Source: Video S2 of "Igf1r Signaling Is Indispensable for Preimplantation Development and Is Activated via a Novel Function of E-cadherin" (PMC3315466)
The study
The authors replace the mouse E-cadherin gene with chimeric cadherins, by knock-in at the E-cadherin locus, and ask which part of the E-cadherin protein is needed in the embryo before implantation. NcEc joins the extracellular domain of N-cadherin to the transmembrane and intracellular part of E-cadherin.

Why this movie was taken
It is part of the basic description of the NcEc mutant, without added drug or growth factor. Embryos from heterozygous intercrosses were collected at E2.5, as precompacted morulae, and cultured in KSOM medium at 37°C. Images look like greyscale transmitted light, with no fluorescent marker. Labels seen in the last frame: left embryo 'ki/+' (green; heterozygous control littermate), right embryo 'NcEc ki/ki' (red; homozygous mutant). Other embryos, partly visible at the edges, are unlabelled. One picture every 15 min for 24 h; the file has more frames than this implies, so many are repeats or in-betweens. No clock or scale bar is seen in the first and last frames.

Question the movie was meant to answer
How do the control and the homozygous NcEc embryo develop over these 24 h, and do they differ?

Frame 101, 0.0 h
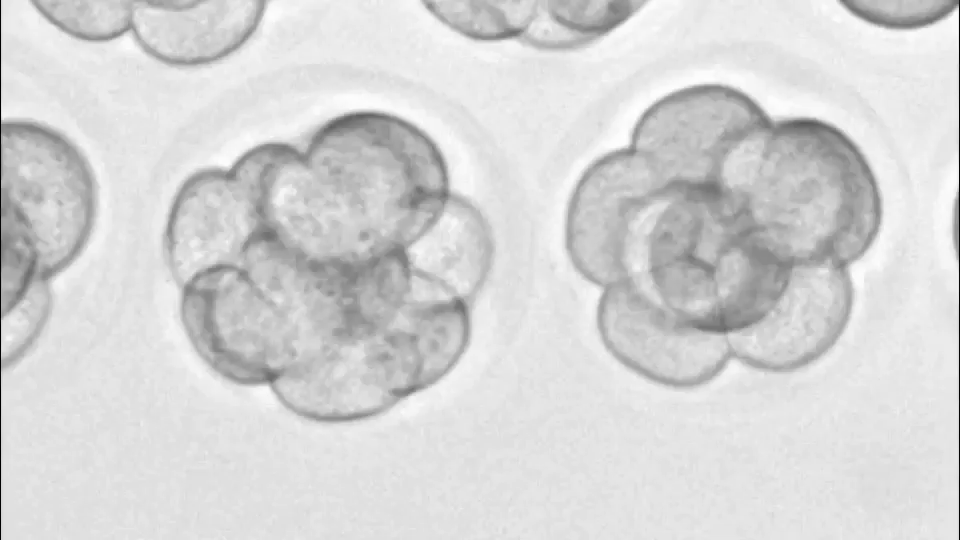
Each embryo is a small ball of blastomeres inside its zona pellucida, the faint halo around it, and its next task is to turn loose cells into an epithelium. In normal mouse embryos, E-cadherin binds between neighbouring cells and couples through catenins to actomyosin. As contractility pulls on the free surfaces, contacts widen and the embryo compacts. Outer cells then polarise, seal together as trophectoderm and pump fluid into a blastocoel, while enclosed cells form the inner cell mass.

The homozygote keeps E-cadherin's cytoplasmic tail but makes its new cadherin with N-cadherin's extracellular domain, so the experiment asks whether that adhesive domain can support these steps. Its mother was heterozygous, so some maternal wild-type E-cadherin probably remains and could help early adhesion.

At this moment neither embryo has compacted. In both the heterozygote (left) and the homozygote (right), blastomeres bulge outward as separate rounded cells with deep clefts between them, so cortical tension still outweighs adhesion at the contacts. The cells nonetheless hold together as one cluster. Overlap prevents an exact count, but roughly eight cells would fit E2.5. Neither has a cavity; the pale crescent in the homozygote is probably an edge of overlapping cells. Their different outlines reflect cell arrangement, with no clear genotype difference yet.

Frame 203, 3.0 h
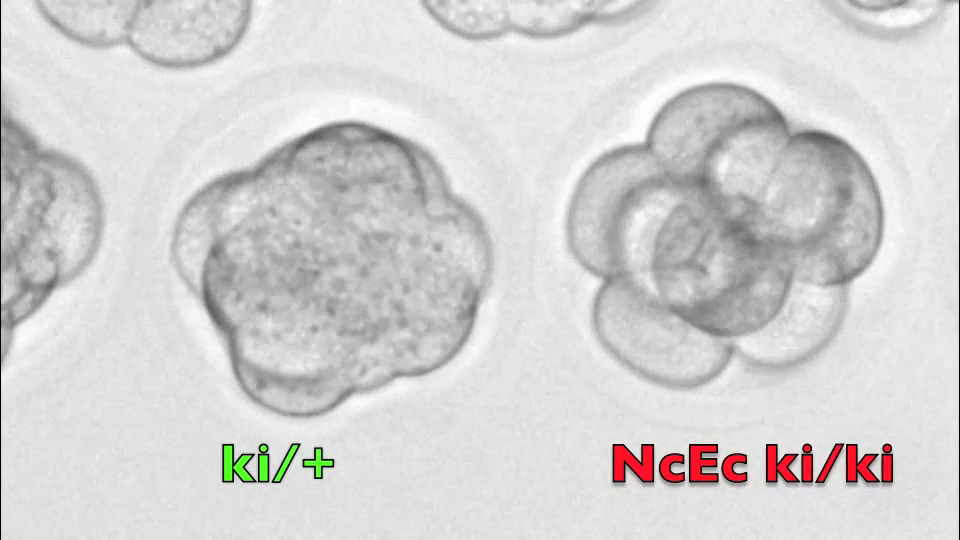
The heterozygote is compacting, while the homozygote remains a cluster of rounded blastomeres. The control first rearranges abruptly within half an hour into more, smaller rounded profiles, which probably means some blastomeres divided beyond the eight-cell stage. From about 1.5 h its cells spread against one another, and by 3 h the clefts are shallow and internal boundaries hard to make out, though a few lobes still bulge. This steady flattening fits wild-type E-cadherin, from the remaining normal allele, holding contacts while actomyosin tension at the free surfaces widens them; neither molecule is visible here.

The homozygote keeps its deep clefts throughout. Its cells shift slightly, and new overlapping outlines on one side could be rearrangement or division. Any remaining maternal E-cadherin, together with NcEc, is enough for cohesion but has not produced compaction so far. Because the control appears to have divided first, a developmental delay could also explain the gap. Neither embryo has a clear blastocoel.

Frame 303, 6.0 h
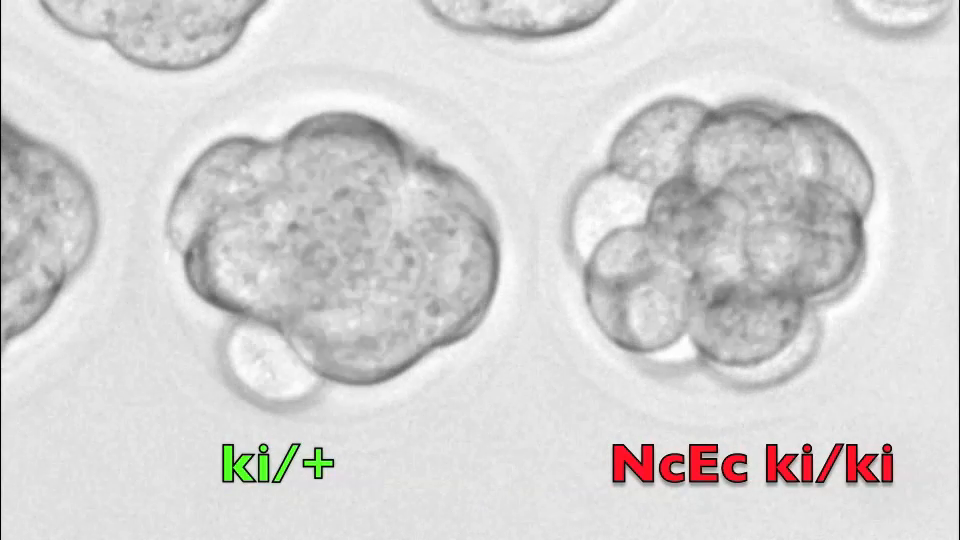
The heterozygote completes compaction and then partly loosens. By about 4 to 4.5 h its outline is nearly smooth, showing that its contacts can overcome cortical rounding. From 5 h single cells bulge out again, and at 6 h one rounded blastomere protrudes below a lobed mass. In normal embryos, dividing blastomeres round up as cortical tension rises, then flatten again, so this is probably mitotic rounding rather than failed adhesion. No completed division is resolved here.

The homozygote stays uncompacted but is proliferating. Between about 4 and 5 h large blastomeres give way to smaller rounded ones, most clearly where an elongated outer cell is replaced by smaller profiles, as expected from cleavage without growth. Mutant cells therefore divide without having compacted. Its centre then draws slightly closer together, yet the outer clefts persist. Delay remains possible: the control flattened soon after its own apparent divisions, so the coming hours are the fairer test. No blastocoel is evident in either.

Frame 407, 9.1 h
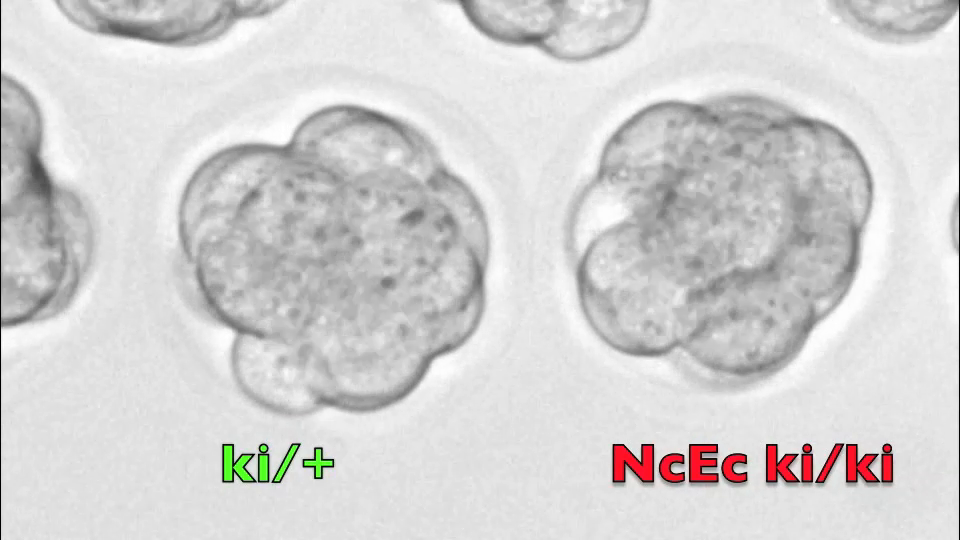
The homozygote is now compacting, later than its littermate. Its rounded blastomeres gradually spread against one another from about 7 h. By 9 h most outer clefts are shallow and the boundaries across its centre have blurred, though one notch and a deep crease remain. NcEc, perhaps helped by residual maternal E-cadherin, therefore supports contact widening as well as cohesion. The flattening follows the mutant's own apparent divisions, which favours delay over inability; weaker adhesion could still contribute.

The heterozygote has become more lobed. Beside its protruding pale cell, a second cell rounds out at 6.5 h and is drawn back by 7.1 h, a brief excursion that fits mitosis. The pale cell, however, still bulges after three hours, so mitotic rounding alone no longer explains it. From about 7.5 h other outer cells bulge slowly, perhaps entering another division round or transiently relaxing their contacts. Neither embryo has an evident blastocoel, so epithelial sealing remains untested.

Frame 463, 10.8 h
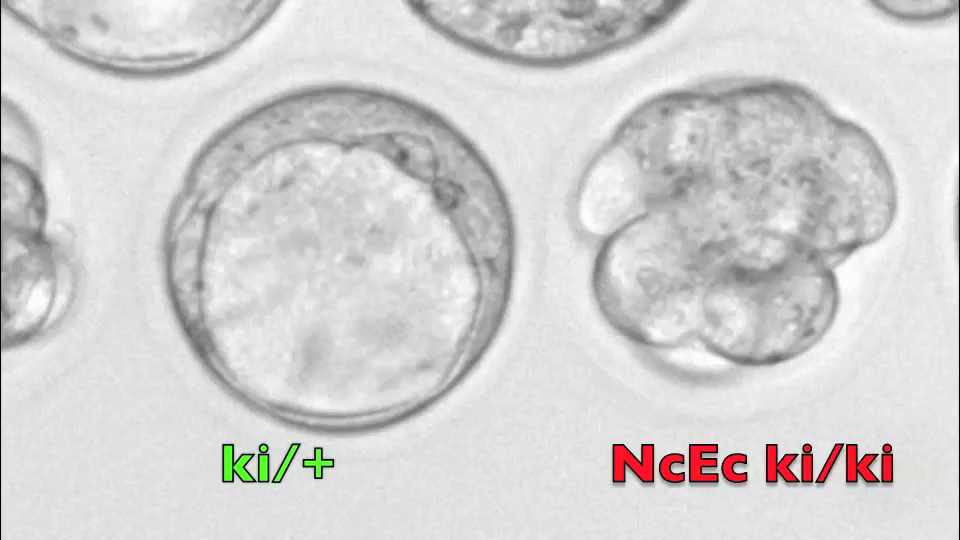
The heterozygote becomes a blastocyst, while the homozygote fails to cavitate and loses part of its compaction. Small clear pockets appear among the control's cells at 9.9 to 10.2 h and merge into one cavity by 10.5 h, still ringed by lobed outer cells at 10.6 h. At 10.8 h, the next recorded picture, the wall is smooth and stretched, the embryo is about 12% wider, and thicker cell material on one side probably includes the inner cell mass. Every embryo in view changes shape in that same step, so recording time was probably lost here and the stretching itself was not seen. In normal embryos, Na⁺/K⁺-ATPase drives fluid inward and tight junctions retain it (PMC3162003), so this cavity implies a working, sealed trophectoderm.

The homozygote stays solid until 10.6 h; across the same gap its cells round apart around a deep cleft. Its small clear patches could be vacuoles, nuclei or trapped fluid. NcEc's late compaction was therefore not stable: weak adhesion or failed polarity and sealing now looks likelier than simple delay, although mitotic rounding during the gap could contribute.

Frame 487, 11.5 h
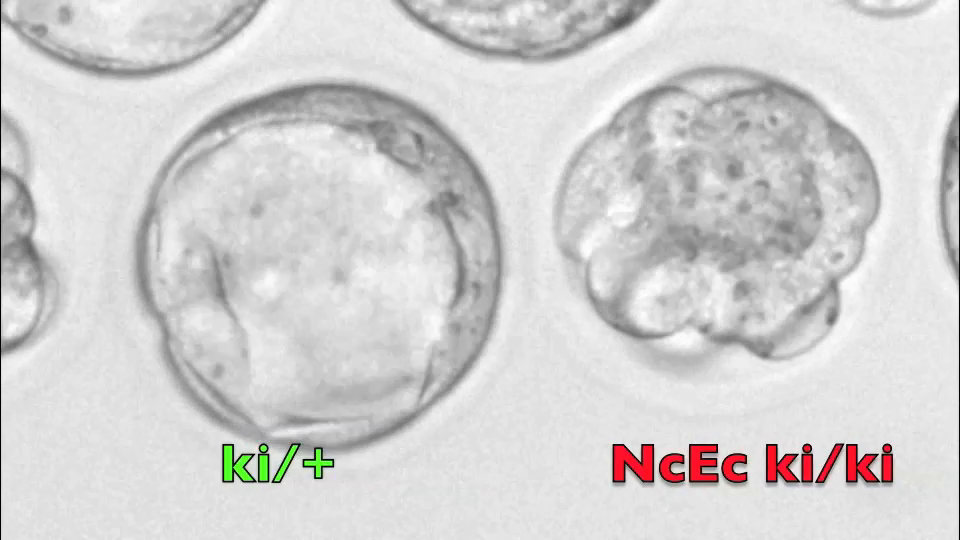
The homozygote pulls itself back together but still does not form a blastocoel. The deep cleft that split it at 10.8 h narrows from 10.9 h and is largely gone by 11.1 to 11.3 h, leaving a dark, granular core partly ringed by paler, bulging cells. The outer cells may be spreading over enclosed ones, although overlap could give the same look. By 11.5 h a small cell protrudes at its lower edge, and the pale patches stay separate. The loosening was thus partly reversible, so mitotic rounding or rearrangement remains plausible. NcEc can evidently re-establish contacts; whether the outer cells polarise and seal is the open question.

The heterozygote holds its cavity and gains about 5% in diameter, or some 15% in volume, as its wall stretches thinner, as expected if fluid transport continues behind tight junctions. By 11.5 h a cell-like bulge indents the cavity from the thin wall, perhaps a trophectoderm cell rounding for division or a brief local inward fold; the cavity has not collapsed.

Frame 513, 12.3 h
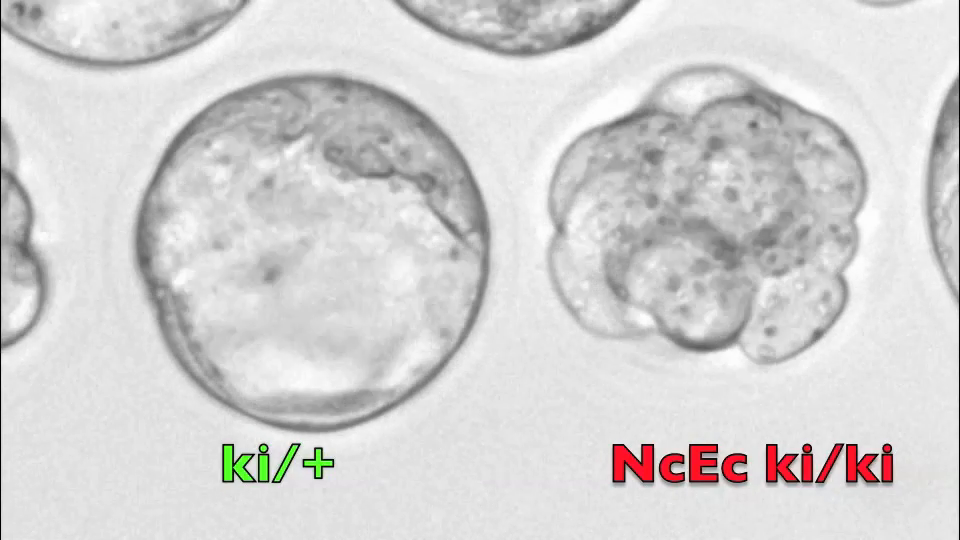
The heterozygote's blastocyst shrinks briefly and then refills, while the homozygote opens and partly recloses along one side. Between 11.5 and 11.8 h the control loses about 5 to 6% of its diameter, or roughly 16% of its volume, and its thin wall kinks inward at the place where the bulge sat at 11.5 h. By 12.1 to 12.3 h the notch has nearly smoothed out and about half the lost diameter is regained, with the probable inner cell mass gathered at one side. Normal blastocysts go through similar contractions, when fluid leaks through a brief junctional gap, sometimes near a dividing trophectoderm cell, and pumping then restores pressure. Either cause is plausible here, and quick recovery means the epithelium resealed.

In the homozygote, outer cells on one side lift away from the granular core at 11.7 to 11.8 h, opening a cleft above and a bright, curved gap below; the gap shrinks by 12.0 h and is largely covered by 12.3 h. It could be an open cleft or fluid briefly held under outer cells, but the embryo does not swell, so no seal lasted. The small protruding cell becomes a full rounded lobe by 11.8 h, and creases sharpen by 12.3 h. NcEc contacts seem to re-form but not stay spread, though mitotic rounding may contribute.

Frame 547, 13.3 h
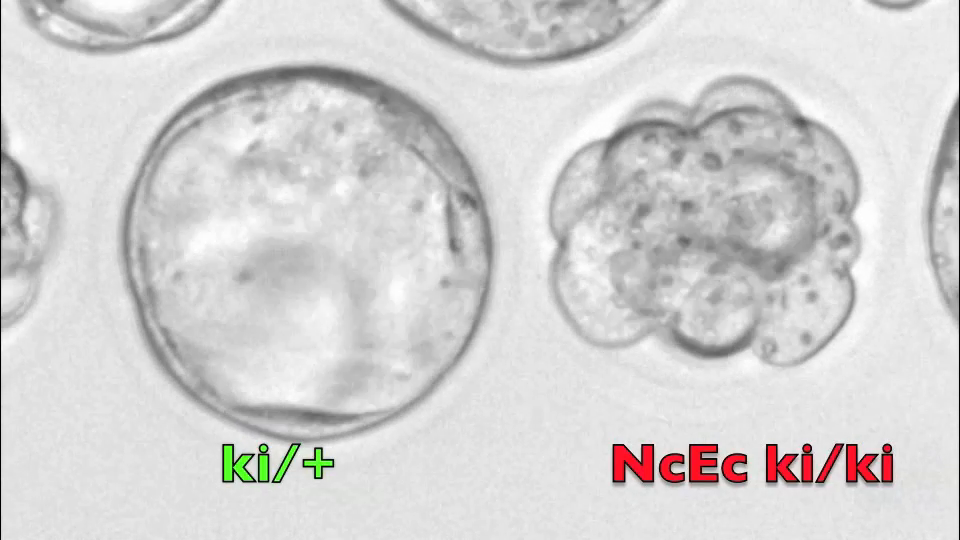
The heterozygote's blastocyst goes on expanding. It gains roughly 4 to 5% in diameter, a much larger share in volume, without another collapse, so the seal re-formed after the earlier shrinkage is holding against continued pumping. Its probable inner cell mass begins as a thick, ragged cluster, and one rounded cell bulges into the cavity at 12.6 h. By 13.0 h this material lies as a thin layer along the wall. Cavity pressure may be pressing these cells flat, but the embryo could also have rolled and carried part of the mass out of focus.

The homozygote does not grow and keeps its deep surface clefts, so it has no net fluid gain to suggest a sealed epithelium. A rounded, pale profile becomes clearer within its granular core from 13.0 h. This could be a cell rounding up, a vacuole or a small trapped fluid pocket; without swelling or a stretched outer wall, it is not convincing as a blastocoel. The pale outer cells remain separate lobes, so NcEc still supports cohesion but no smooth trophectoderm is visible.

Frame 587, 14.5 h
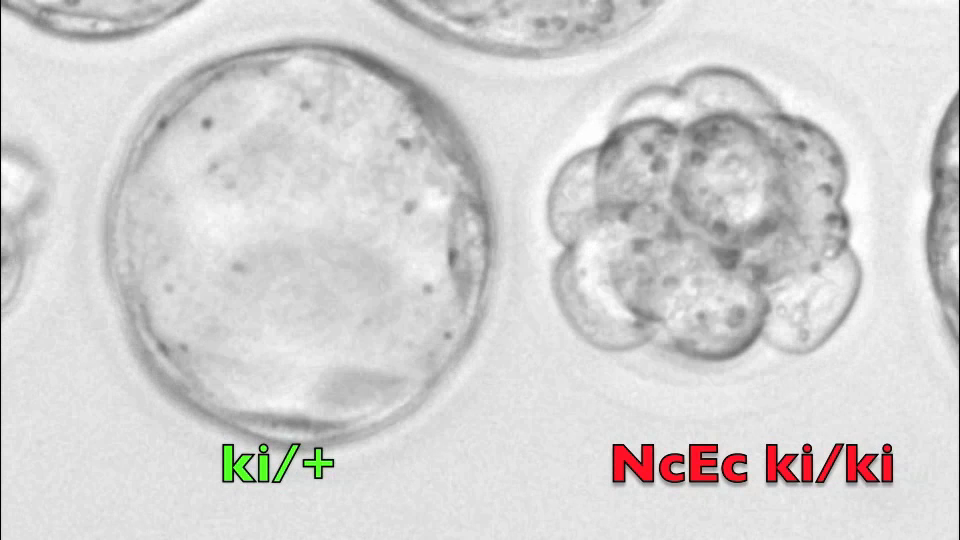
The heterozygote's blastocyst keeps expanding, adding about 5 to 6% in diameter, or roughly 15 to 20% in volume, with no dip. The trophectoderm therefore stays sealed as fluid enters, and its cells stretch thinner along the wall. Cells on one side remain lens-shaped, probably thicker trophectoderm around nuclei. No compact inner cell mass is in clear view, so whether it was flattened or rolled out of focus is still unsettled.

The homozygote gains no size and keeps its clefts, so it still shows no sign of retaining fluid. The pale profile in its core blurs and shifts until about 14.3 h. By 14.5 h a distinct cell with a complete rounded outline and peripheral granules stands out there. This favours a rounded blastomere over the trapped fluid pocket considered earlier, although a vacuole inside the cell remains possible. It may be rounding for mitosis or rolling into focus. Granules change position within several outer cells, so the cells appear alive and active; their failure to form a smooth epithelium is not simply arrest or death.

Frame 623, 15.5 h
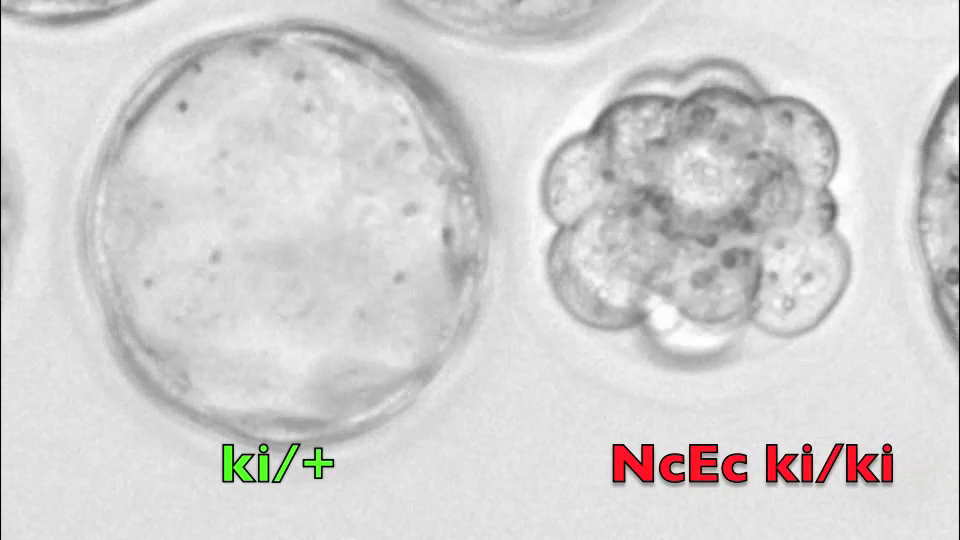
The heterozygote's blastocyst keeps inflating, gaining roughly 4% in diameter without a dip, so its trophectoderm still retains the fluid it pumps. The wall stays thin with a few thicker, cell-like segments, and no compact inner cell mass comes clearly into view.

The homozygote remains a lobed cluster of about the same size, so it still shows no net fluid gain. From 14.7 h a clear, smooth-edged lobe emerges at its lower margin and grows steadily. It could be a fluid-filled bleb or a small pocket between cells, but neighbouring near-side cells shift upward as the pale lobes at the opposite margin become more covered. A roll of the cluster exposing a deeper, out-of-focus cell is therefore at least as likely. The lobe is not convincing as a blastocoel.

The rounded cell in the core does not visibly divide. Its pale centre persists, ringed by granules, with a small round body inside by 15.4 h, perhaps a nucleus with a nucleolus. That would weaken the earlier suggestion of mitotic rounding.

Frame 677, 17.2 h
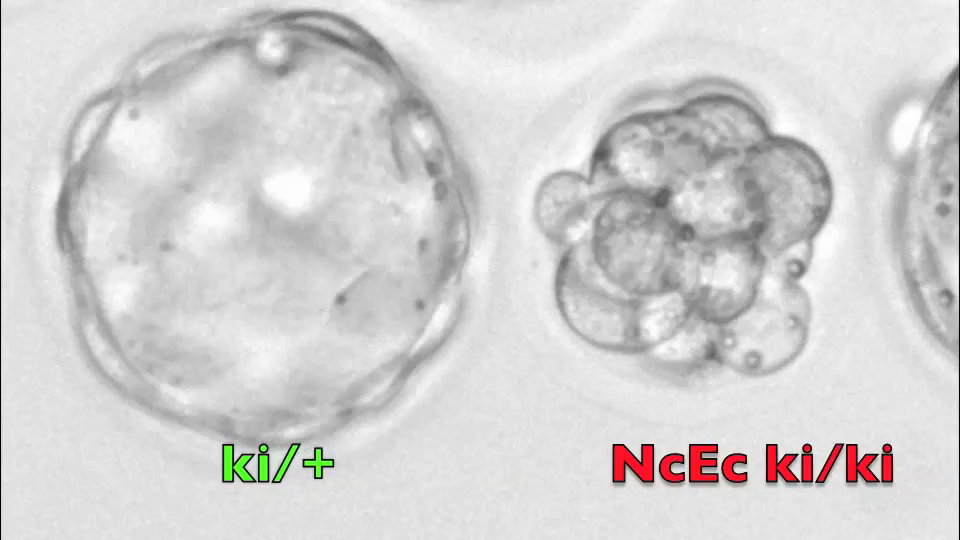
The homozygote's cells rearrange into smaller, rounder blastomeres instead of forming an epithelium, and some cell material may be lost. The core cell's pale centre spreads and blurs by 16.1 h, its outline is lost by 16.3 h, and several smaller rounded profiles sharpen from 16.6 to 17.2 h. Division would fit this, with the nucleus-like centre disappearing at mitosis, but no cleavage furrow is resolved and the cluster may also be rolling. The clear lower lobe shrinks after 16.6 h and gives way to small profiles, which weakens the idea of an expanding cavity. Beside it, a small clear body seen at 16.1 h looks coarsely granular by 16.3 h, and only a faint speckled patch lies there at 16.6 h, perhaps a fragment or small cell that broke down. The cluster gains no size, so NcEc still provides cohesion without visible whole-embryo sealing.

The heterozygote's blastocyst expands by about 5% until 16.9 h, then narrows slightly as its wall becomes scalloped, with lens-shaped cells bulging outward. Falling cavity pressure probably lets stretched trophectoderm cells thicken, perhaps starting another contraction; the cavity remains open.

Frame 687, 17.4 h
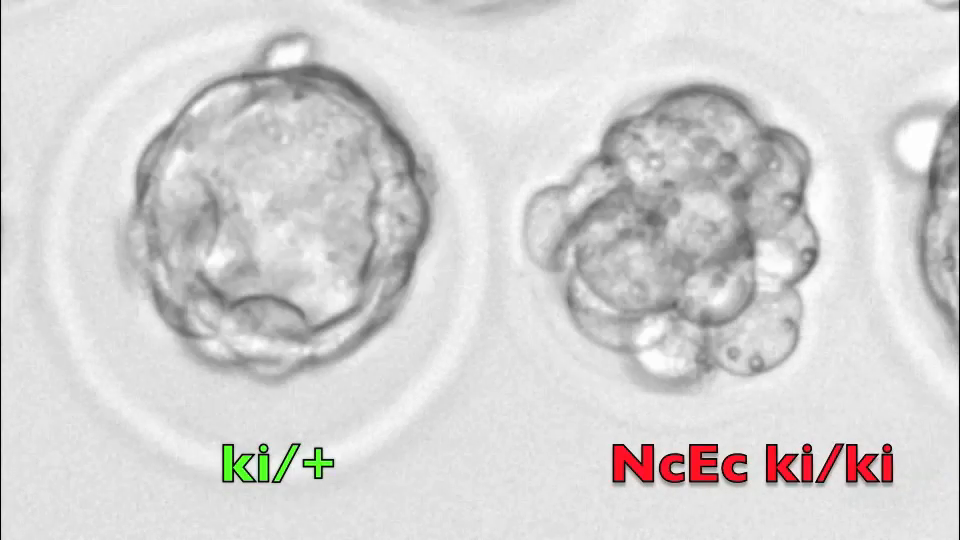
The heterozygote's blastocyst collapses suddenly but keeps its cavity. Its diameter falls by roughly a quarter to 30%, so it loses perhaps 60% of its volume, over two recorded steps: at 17.3 h it is already about a sixth narrower, with strongly scalloped outer cells, and it shrinks as much again by 17.4 h. The zona stays behind as a wide ring, with a small body, probably a polar body, left outside the trophectoderm. This supports the earlier suggestion of a contraction starting as the wall scalloped. Fluid probably escaped through a brief junctional breach; such a fast loss is too abrupt for slowed pumping alone. The trophectoderm shortens and thickens as tension is released, and several cells now bulge into the cavity. By 17.4 h the outer surface is already smoother and continuous, so the cells remain attached; refilling would show that they have resealed. No compact inner cell mass is yet certain.

The homozygote's lobes shift and some core outlines blur, through slight spreading or rolling. Its size changes only a little: with no pressurised cavity, it has nothing to collapse.

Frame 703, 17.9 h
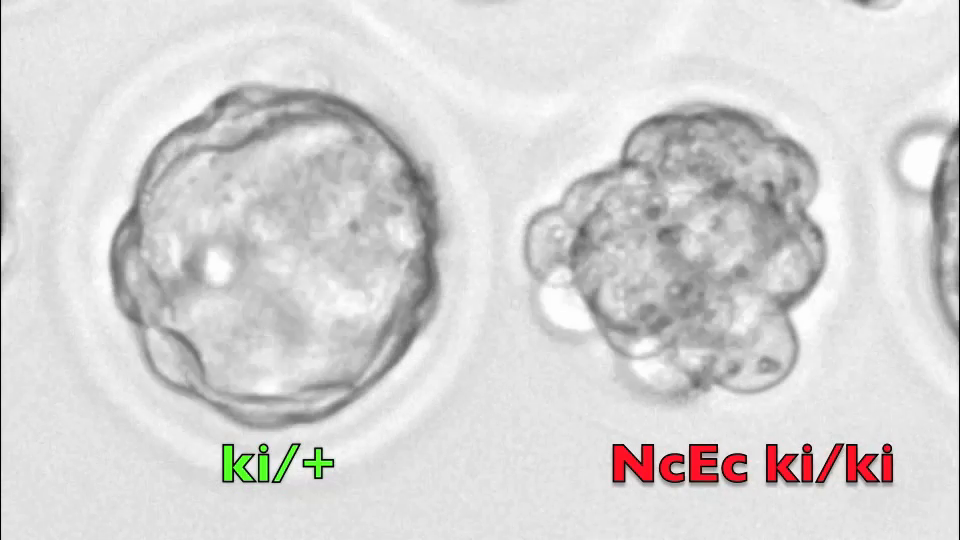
The heterozygote's blastocyst is already refilling, so its trophectoderm has resealed after the collapse. Its diameter rises by roughly 10%, or about a third in volume, leaving it well short of its earlier size inside the zona. The cells that bulged into the cavity along its lower and right sides flatten into the wall by 17.8 h, as expected when returning fluid pressure stretches them, while a few lens-shaped cells stay thick. Quick recovery supports a brief junctional leak rather than lasting damage, with ion-driven pumping continuing behind the restored seal. An inner cell mass is still not clear.

The homozygote gains no size. Its core cells draw together as their rounded boundaries and creases blur, probably another transient spreading of NcEc contacts, though rolling could add to it. A clear, smooth body appears at its margin by 17.8 h, beside the small protruding cell. It could be a fluid-filled bleb or a polar body coming into view; lying outside the core, it is not evidence of a blastocoel.

